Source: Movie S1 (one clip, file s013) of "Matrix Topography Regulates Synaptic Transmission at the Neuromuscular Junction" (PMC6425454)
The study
The authors grow mouse myoblasts (primary or the C2C12 line) into myotubes on Matrigel-coated poly(urethane acrylate) substrates that are flat or carry grooves 200 or 1600 nm wide. They then plate mouse neural stem cells on top, differentiate them, and test how the substrate affects the nerve-muscle culture.

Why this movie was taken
It belongs to the functional tests, in which glutamate (excitatory neurotransmitter) or curare (acetylcholine receptor blocker) is added during filming. Controls without neural cells were also filmed. The clip has no label: the substrate is probably grooved, and file order weakly suggests C2C12, 1600 nm and curare, but cell type, groove width, drug and presence of neural cells are all unsure. Single transmitted-light view on an inverted microscope, no fluorescent marker. Videos were taken at 30 fps; the file has 491 frames, about 147 distinct. The time of drug addition, elapsed time and scale are not given.

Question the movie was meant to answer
Do the myotubes move or contract, where, and does this change during the recording?

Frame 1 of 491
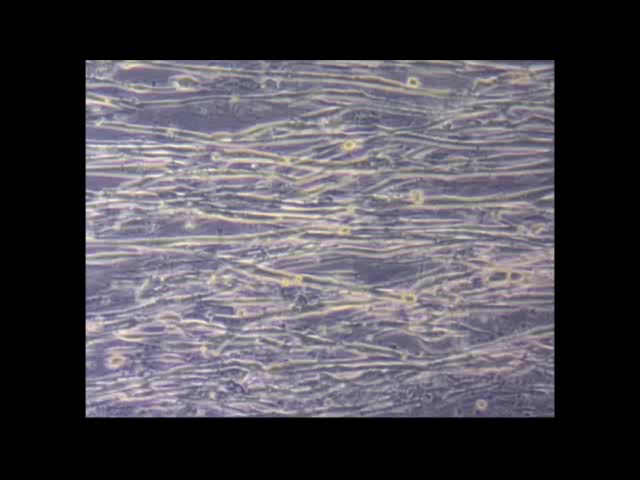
Myoblasts have fused here into a dense sheet of myotubes, long multinucleate muscle cells that lie nearly parallel across the field, with a few crossing at shallow angles. This shared axis fits contact guidance, in which adhesions and actin bundles line up along grooves, although the grooves themselves are not resolved and crowded myotubes also align with one another to some extent.

In a working nerve-muscle culture, glutamate excites the neurons, which release acetylcholine onto nicotinic receptors in the myotube membrane. Depolarisation then releases calcium from the sarcoplasmic reticulum, and sarcomeres shorten along the cell's long axis. Curare blocks those receptors, so it should stop nerve-driven twitching but spare contraction that the muscle generates itself; cultured myotubes can twitch without nerves. Drug and neural cells are unconfirmed for this clip.

At this moment the myotubes look mature in shape: slender, continuous and refractile at their edges, with no widespread rounding or detachment. Small round, bright cells sit on or between them, probably loosely attached, unfused or dying cells, though some could be neural. Thinner processes run among the myotubes, but shape alone cannot separate neurites from thin muscle cells. One still cannot show whether any myotube is contracting; that needs displacement along the fibres in later frames.

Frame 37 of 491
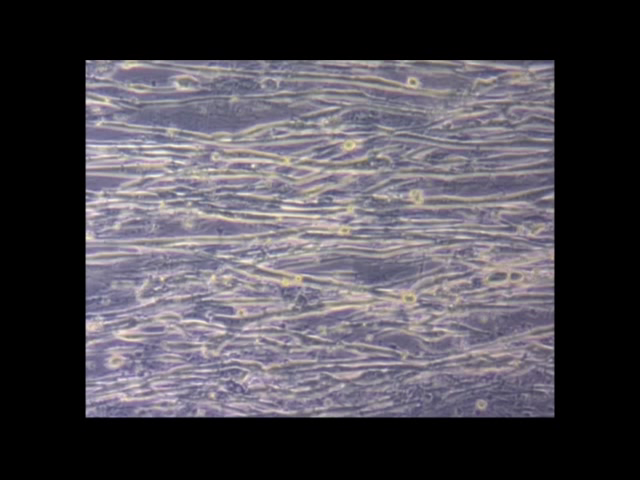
The sheet is nearly still over this interval, but it is not inactive: one long straight fibre running past the lower cell-poor gap gives a tiny twitch part-way through. Its two halves draw toward each other by about half a percent of the span between them, then return within one or two new images, while round cells elsewhere in the sheet keep their positions. Opposite movement along one fibre's own axis, followed by recoil, is what brief sarcomere shortening should produce; movement of the dish or loss of focus would not do this.

A twitch in cultured myotubes typically lasts a few tenths of a second. A new image appears only every six frames, about 0.2 s if the stated 30 fps holds, so such a twitch is caught once or twice at most.

At least one fibre therefore already has working contractile machinery and is being activated, either by its own membrane or by a nerve ending, if neural cells are present. Its quiet neighbours may lack drive, have immature sarcomeres, or be held too firmly to move.

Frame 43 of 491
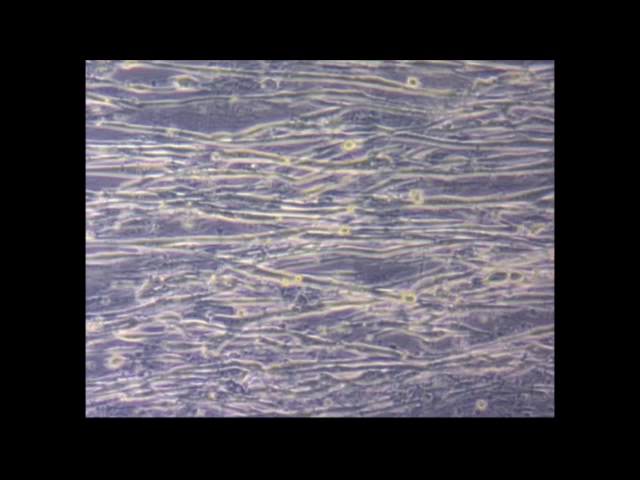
The long straight fibre by the lower cell-poor gap twitches again, a little more strongly than before. Its two halves approach each other by a little under one percent of the span between them, and the thin fibres lying against it are carried a short way with it. The oblique myotube just below, and the round cells elsewhere in the sheet, do not move, so the event belongs to this fibre or its bundle.

A second twitch of the same fibre with the same direction of pull, about 0.8 s after the first if 30 fps holds, points to recurring activation of one cell, with its neighbours only dragged along. Cultured myotubes can fire by themselves, but in a human-muscle, rat-nerve culture single myotubes began twitching only once motor nerve endings had reached them (PMC7599749). Either source of drive is possible here, and the movie does not identify neurons.

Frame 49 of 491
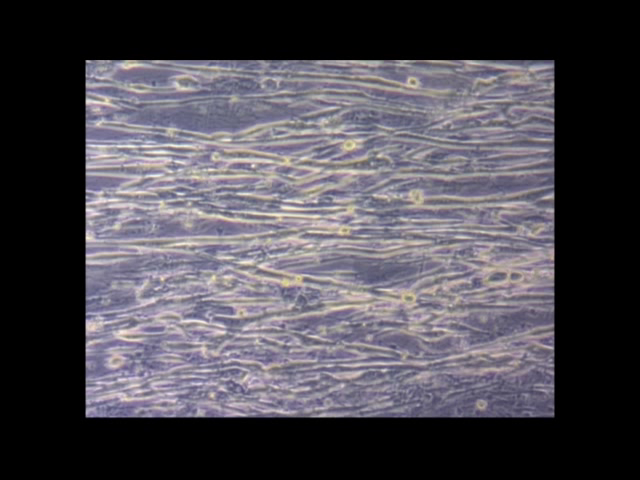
The oblique myotube now twitches, the clearest contraction so far. Its upper part moves down along the fibre while the round cell at its lower end is drawn back the opposite way, so the span between them shortens by about one percent. Thin fibres beside each end are dragged inward with it, and the rest of the sheet stays put. Two ends approaching each other along the cell axis is the signature of sarcomeres shortening against yielding attachments.

The straight fibre by the lower cell-poor gap has meanwhile relaxed, so the two fibres do not twitch together. Separate timing in neighbouring cells argues against a nudge of the dish and against electrical coupling of the whole sheet; each cell is probably reaching threshold on its own or through its own input. The shift is only a small fraction of a fibre's width and is easily overlooked. No drug effect can be read from it, because nothing yet marks an addition.

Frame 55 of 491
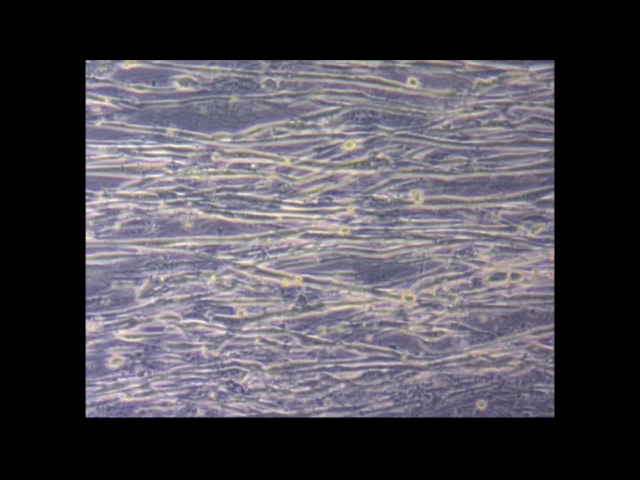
The oblique myotube is relaxing. It is still shorter than its resting length, but its upper part and the round cell at its lower end have each moved part of the way back, leaving a little over half of the shortening. The neighbouring thin fibres return with it, and the kinked myotube bordering the cell-poor gap shows no pull. Partial recovery in one step fits calcium being pumped back into the sarcoplasmic reticulum while elastic attachments to Matrigel and to neighbouring cells re-lengthen the fibre.

The estimate of about 0.2 s for six frames should be held loosely, because the file gives only one new image in that time. On that scale the twitch lasts several tenths of a second, within the usual range for cultured myotubes, and its tail is slower than its onset. The rest of the sheet remains quiet.

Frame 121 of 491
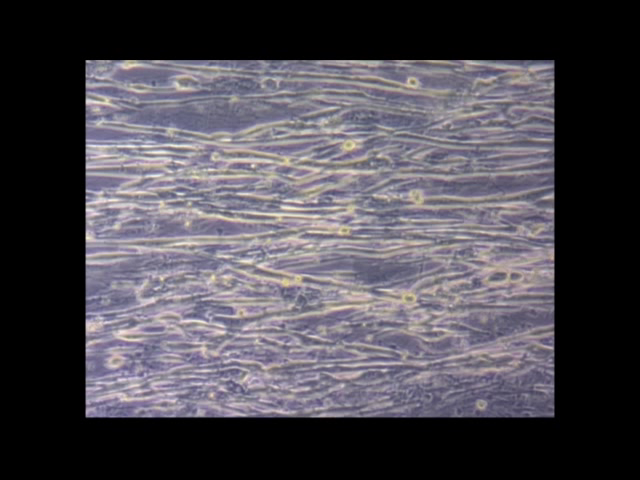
The oblique myotube completes its relaxation at the start of this stretch, returning to its resting length by the next new image, so the contraction was a twitch of roughly 0.4 s if 30 fps holds, with no lasting shortening. Near the end, the straight fibre by the lower cell-poor gap gives another small twitch, its halves approaching by under half a percent before recoiling.

Between those events the sheet is quiet for more than a second. Activity is therefore sparse, limited to a few cells and irregular. The fibres do not thin, round up or peel away, so this low level of activity is not a sign of damage. The muscle probably sits near threshold in a few fibres, with spontaneous membrane firing and occasional nerve input both possible. Receptor block that silenced all nerve drive could coexist with self-generated twitches, so their presence does not rule it out.

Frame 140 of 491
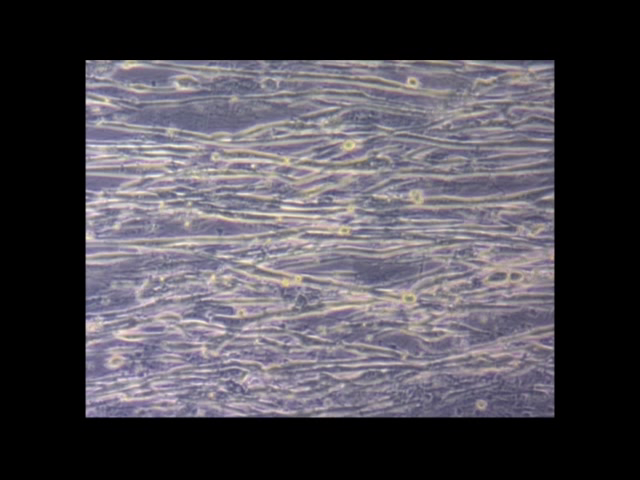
The myotubes rest over this interval, about 0.6 s if 30 fps holds, with no convincing twitch in either of the fibres that have contracted so far. The two small round cells on the oblique myotube keep their spacing from each other and from the dark clump of cells or debris beside it, and the looped, slack-looking fibres below them neither straighten nor buckle further. A shortening fibre should carry its attached cells along and then let them recoil, and neither movement occurs.

A pause of this length is expected from cells that have been twitching only every one to three seconds, so it does not suggest that activity has stopped. Immature sarcomeres cannot explain the quiet of those two fibres, since they have already shortened; they are simply between activations. In the rest of the sheet, absent drive, receptor block or weak contractile machinery would all look the same.

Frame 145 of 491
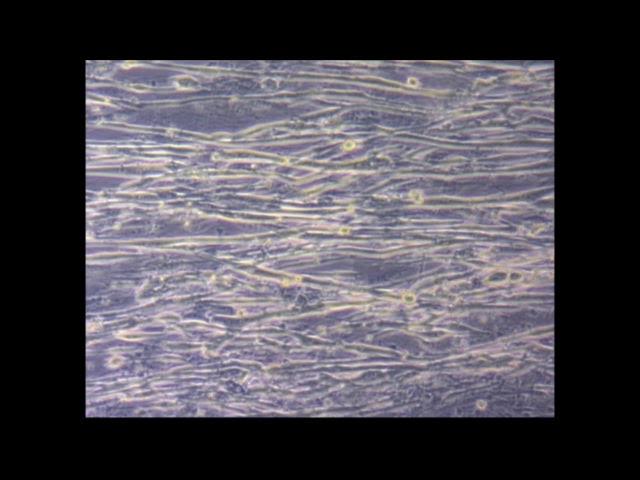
The oblique myotube twitches again, more weakly than before: its upper part dips along the fibre and the span to the round cell at its lower end shortens by roughly half a percent. The looped, slack fibres beside the cell-poor area keep their width and their pointed ends, and the taut myotubes above do not move, so the contraction is confined to this one cell and what it drags.

The second twitch follows the first by about 3 s if 30 fps holds. The smaller size may mean that fewer sarcomeres were recruited, or that the single image sampled the rise or fall and missed the peak. Slack loops would be a poor place to detect weak force, because small shortening can be absorbed without moving their ends. Repeated twitches in the same myotube, with quiet neighbours, fit one excitable cell firing on its own or through its own nerve contact.

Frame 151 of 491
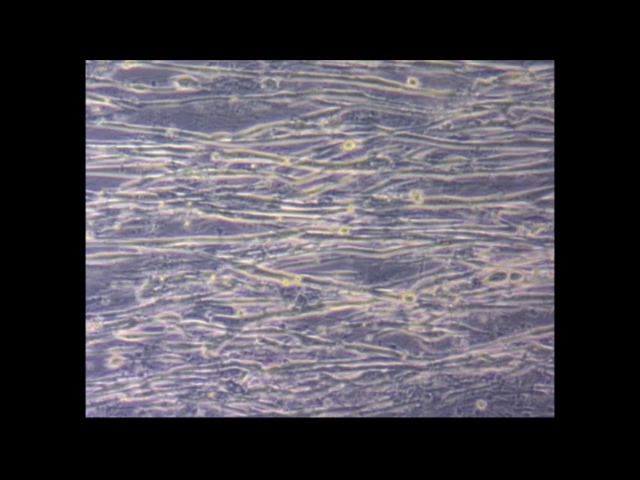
The oblique myotube has relaxed: its upper part and the round cell at its lower end are back at their resting spacing, so its weak contraction lasted no more than about 0.4 s if 30 fps holds. The looped fibres keep their pointed ends and the gap between their strands, and the granular, irregular cell mass above them, probably unfused or degenerating cells, holds its shape and its distance from the long straight myotube nearby.

Full recoil shows that the attachments at both ends held and behaved elastically, so this was an ordinary twitch and nothing slipped. The pulling stays local because each myotube is anchored to the Matrigel along its length and passes little force sideways. The other fibres show no movement; whether they lack drive or are held too firmly cannot be told. Nothing marks a drug response.

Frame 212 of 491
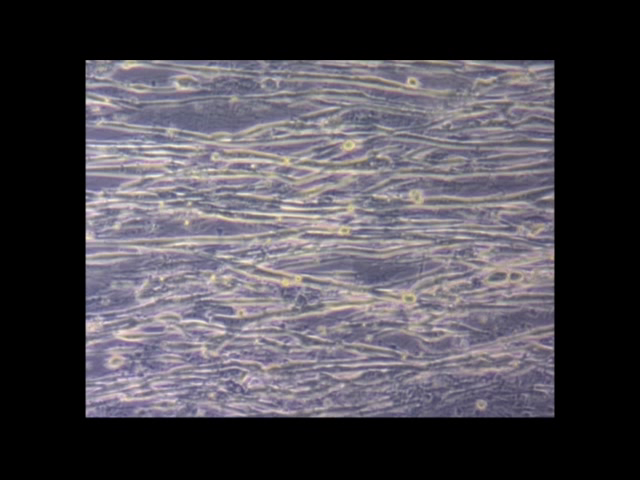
The sheet stays quiet for most of this longer stretch, about 2 s if 30 fps holds, apart from one small twitch of the straight fibre by the lower cell-poor gap. Its halves draw together by under half a percent and return by the next image or two, repeating the movement it made earlier. The oblique myotube does not contract here, and the branched cell mass and looped fibres keep their spacing.

Roughly 7 s into the clip, at least two fibres are thus intermittently active, each at its own irregular intervals and without a shared rhythm. In one human-muscle, rat-nerve culture, mature innervated myotubes contracted together at about 1.2 per second (PMC7599749); this sheet is far less active and not synchronised, so any nerve drive is sparse or immature. No slow shortening accompanies the twitches, so there is no sign of calcium-driven contracture.

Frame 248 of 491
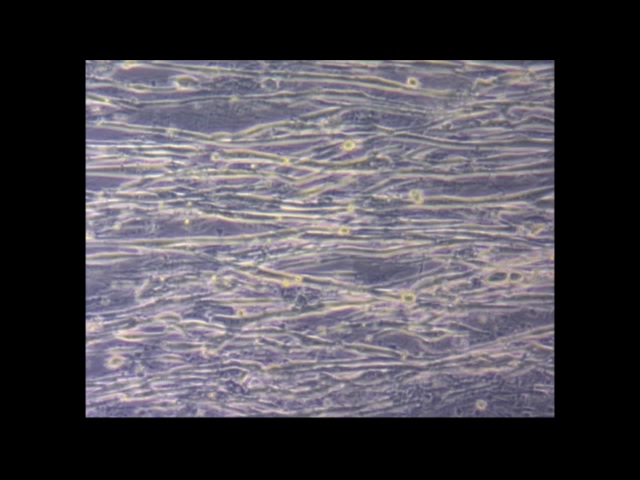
The oblique myotube contracts twice toward the end of this stretch. A small twitch shortens it by about half a percent, it relaxes fully by the next image, and about 0.4 s after the first (if 30 fps holds) it contracts again, the strongest twitch so far at about one and a half percent. In the last frame its upper part is pulled down along the fibre, the round cell at its lower end is drawn the other way, and thin fibres around both ends follow.

The small bright granule in the gap beside the straight bundles does not move and the rest of the sheet is still, so this is the cell's own shortening and not a shift of the dish. Two contractions in quick succession, the second larger, suggest that the cell has become more excitable or is receiving a short burst of input. No disturbance is visible yet, so there is no reason to link the burst to a drug.

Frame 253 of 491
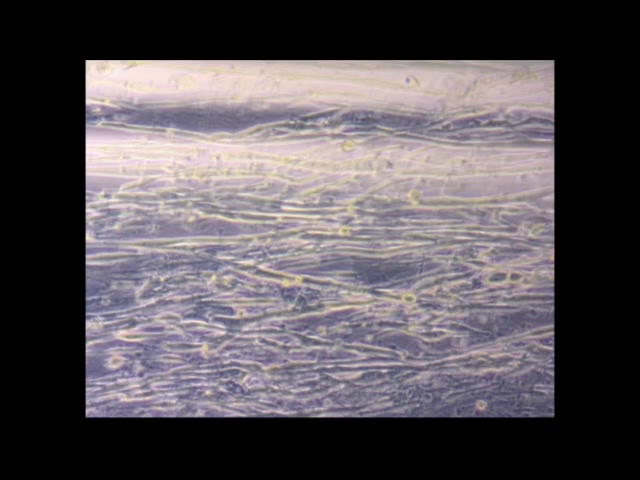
The culture has just been disturbed, and this may be the moment of drug addition. Within about 0.2 s, if 30 fps holds, the upper part of the sheet brightens and loses contrast, as a pipette or a rippling medium surface could cause by redirecting the light. The sharp-edged strip that stays dark is probably an imaging effect, not a different response by those cells. A small bright granule that had been resting in the gap between the fibres is pushed aside and blurs, which fits medium starting to flow over the cells.

The oblique myotube was already contracted when this began. It is now relaxing, with about half of its shortening left, so that twitch came before the visible disturbance and was not caused by it.

Before the disturbance, then, the muscle was sparsely active, with a few fibres twitching on their own schedule. A blocker would be expected to stop any nerve-driven part of this and an excitant to increase it, but mechanical disturbance could do either.

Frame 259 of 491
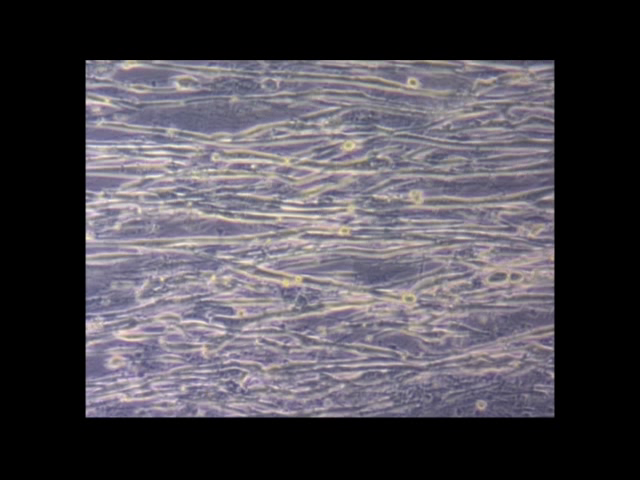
The medium has probably moved over the culture, while the myotubes themselves stay anchored and the oblique one finishes relaxing. The upper sheet regains its normal contrast within about 0.2 s, if 30 fps holds, and the fibres hidden by the glare reappear along their earlier courses. The bright granule that had rested in the gap beside the straight bundles is no longer there, so the flow was strong enough to carry away loose material. The round cells seated on the fibres keep their places.

The oblique myotube retains only a small fraction of its last shortening, and no other fibre contracts, so the disturbance has not visibly set off a mechanical response. So brief a loss of contrast, with no lasting change in the cells, fits light deflected by a pipette or moving medium.

If fluid was added, stirring could spread a drug across the field much faster than diffusion alone, but it must still reach its receptors, so this is too early to judge an effect.

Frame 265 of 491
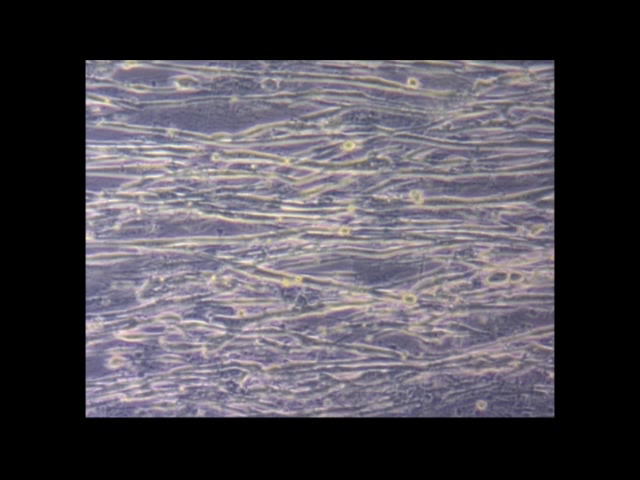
The oblique myotube is back at its resting length, and no other fibre shortens over about 0.2 s if 30 fps holds. In the bundles below the upper cell-poor gap, the round cell at a myotube's tip keeps its distance from the small bright granule beside it, and the long straight fibre further down holds its line. The hooked end of one short process looks slightly brighter but does not move, so this is more likely recovering image detail than local contraction.

A mechanically triggered twitch would probably have started within a fraction of a second, so its absence suggests that the disturbance did not bring these membranes to threshold. If a drug was added, it may not yet have reached its receptors. The fibres that twitched earlier often paused for a second or more, so a short quiet spell after the disturbance does not yet show that activity has been blocked.

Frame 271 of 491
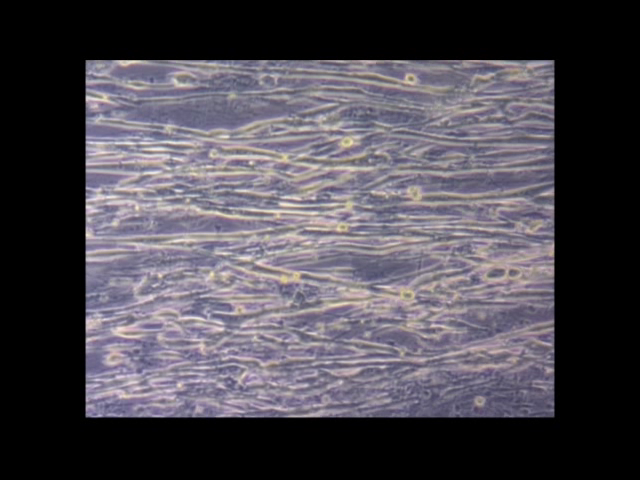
The whole culture moves as one piece over this interval, probably because the dish was nudged, and the myotubes themselves show no clear contraction. Round cells far apart in the sheet, on different fibres and beside the cell-poor gaps, all shift in nearly the same direction and by nearly the same small amount, mostly across the muscle axis. Sarcomere shortening would pull along that axis, most strongly near the active fibre, and would change the spacing between attached cells. Instead, the two cells riding on the oblique myotube keep their separation and their distance from the dark clump beside it, and the kinked fibres above keep their bends.

Coming so soon after the brief loss of contrast, this strengthens the idea that someone was handling the dish, possibly to add the drug. The jolt neither detaches cells nor visibly triggers a twitch, though very small contractions would be harder to detect during the shift. There is still no recognisable drug response.

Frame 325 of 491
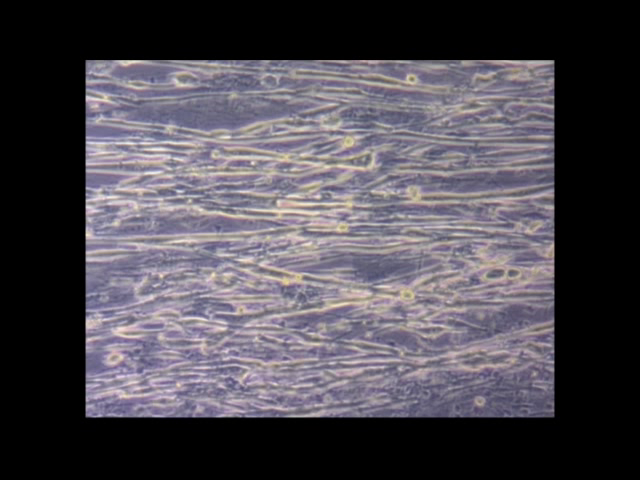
A wave of contraction enters the sheet from one end of the fibres and travels along them, the first event to involve many myotubes. After about 0.8 s of stillness following the shift of the dish, cells at the end of the field beyond the hooked myotube's tip begin to move. Fibres ahead of the front are drawn along their axis toward it, by a small fraction of a fibre's width, and move back as the front passes. By the end of this interval the front has covered roughly two thirds of the field, at a nearly constant pace of about one field width in 1.4 s if 30 fps holds.

This order fits cells behind the front shortening and tugging on those still relaxed. As the front arrives, the hooked myotube draws back its tip, which turns blunt and refractile within one new image, and about 0.3 s later a straight fibre nearer the advancing side shows a thick, bright end.

Conduction of an action potential along a fibre would cross such a field between two images, so the front probably marks a stimulus spreading over the cells, such as a chemical carried by moving medium; a calcium or cell-to-cell mechanical relay is also possible. Glutamate acting through neurons would fit, but a direct action on muscle would too. Receptor block by curare would not itself start contraction.

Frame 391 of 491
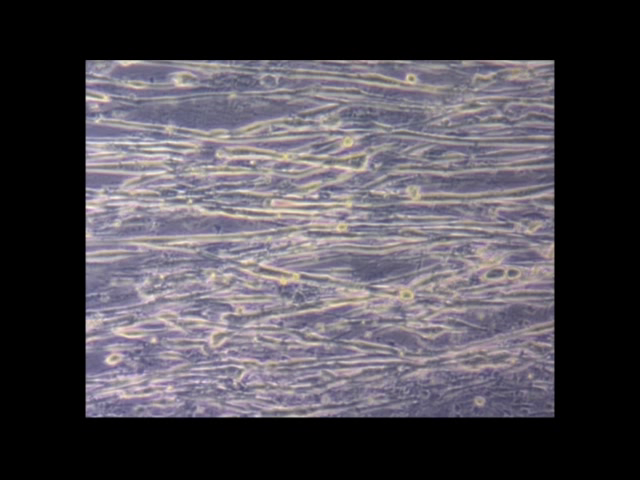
The contraction wave reaches the far end of the field over about the first 0.5 s (if 30 fps holds), and then the sheet settles, partly relaxing and partly staying shortened. As the front passes the looped region, a slender oblique process collapses into a thick, blunt knob within one new image, a fibre just above pulls back to a rounded end, and the loop beside them loses one of its points. The hooked myotube draws in further, its tip and the round cell at its other end moving toward each other.

The oblique myotube that twitched earlier now shortens by about 3%, twice its largest earlier twitch, and over the next second or so gives back only about a quarter. Fibres in the upper sheet largely spring back to their starting places, whereas much of the lower sheet stays drawn inward from both ends. The straight fibre with the thick end is not simply shortening, because that end moves away from its body; it may be pulled or pushed by its neighbours.

Partial recoil means some cells contracted and relaxed, while the rest hold tension or lost anchorage at their tips. Sustained high calcium, fused twitches or slipping adhesions could each explain the hold. Glutamate-driven nerve input or direct excitation of muscle could start it; receptor block alone would not.

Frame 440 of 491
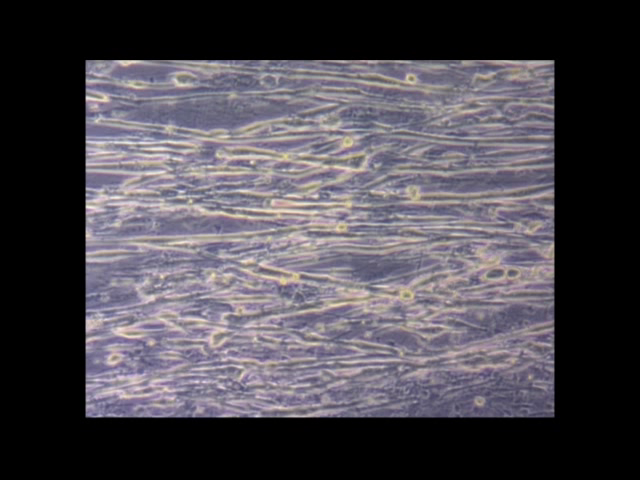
The shortened myotubes hold their new lengths: none relaxes further, and no fibre contracts over about 1.6 s if 30 fps holds. The thick knob formed from the collapsed oblique process stays blunt and in place, the neighbouring loop does not regain its lost point, and the hooked myotube stays drawn in. The two cells riding on the oblique myotube keep their spacing, and neither this cell nor the straight fibre by the lower cell-poor gap gives any of the brief twitches seen before the wave. One small granule between the loop and the round cell below it creeps slightly, but its neighbours do not follow, so it is probably loose material.

The hooked myotube has now been short for about 4 s and the knob for over 3.5 s, far longer than a single twitch, with no visible rhythm. Contracture under sustained high calcium, or tips that lost adhesion and cannot re-extend, fits best. The silence of the twitching fibres suggests that they are refractory, held short, or no longer receiving input. It cannot be read simply as receptor block, because adding plain medium also halted twitching in another nerve-muscle culture (PMC7599749).

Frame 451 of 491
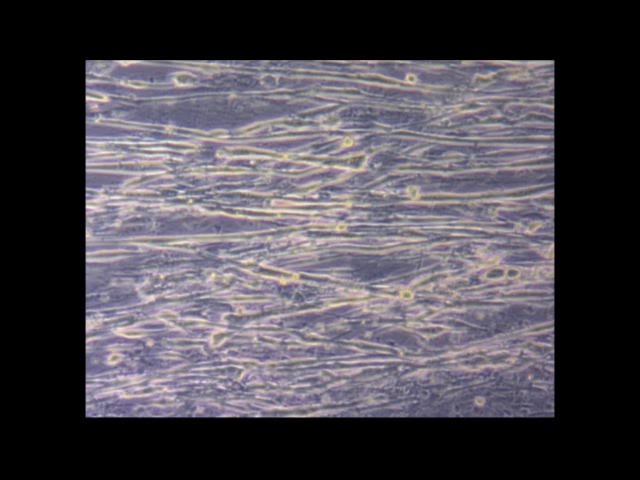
The shortened myotubes still hold their new lengths, with neither relaxation nor fresh shortening over about 0.4 s if 30 fps holds. The round cell at one end of the hooked myotube keeps its gap from the blunt fibre ends facing it, and the wavy myotube beside the cell-poor area keeps its bend and the small star-shaped cell riding on it. The knob left by the collapsed process is also unchanged. The loose granule near the looped fibres creeps slightly further in the same direction while the muscle around it stays still, so it is probably drifting or being tugged by something too thin to resolve.

A relaxing twitch would have begun to spring back within this time, so this slightly extends the case for a held contracture or for tips that have lost their anchorage. It does not separate the two or identify the trigger.

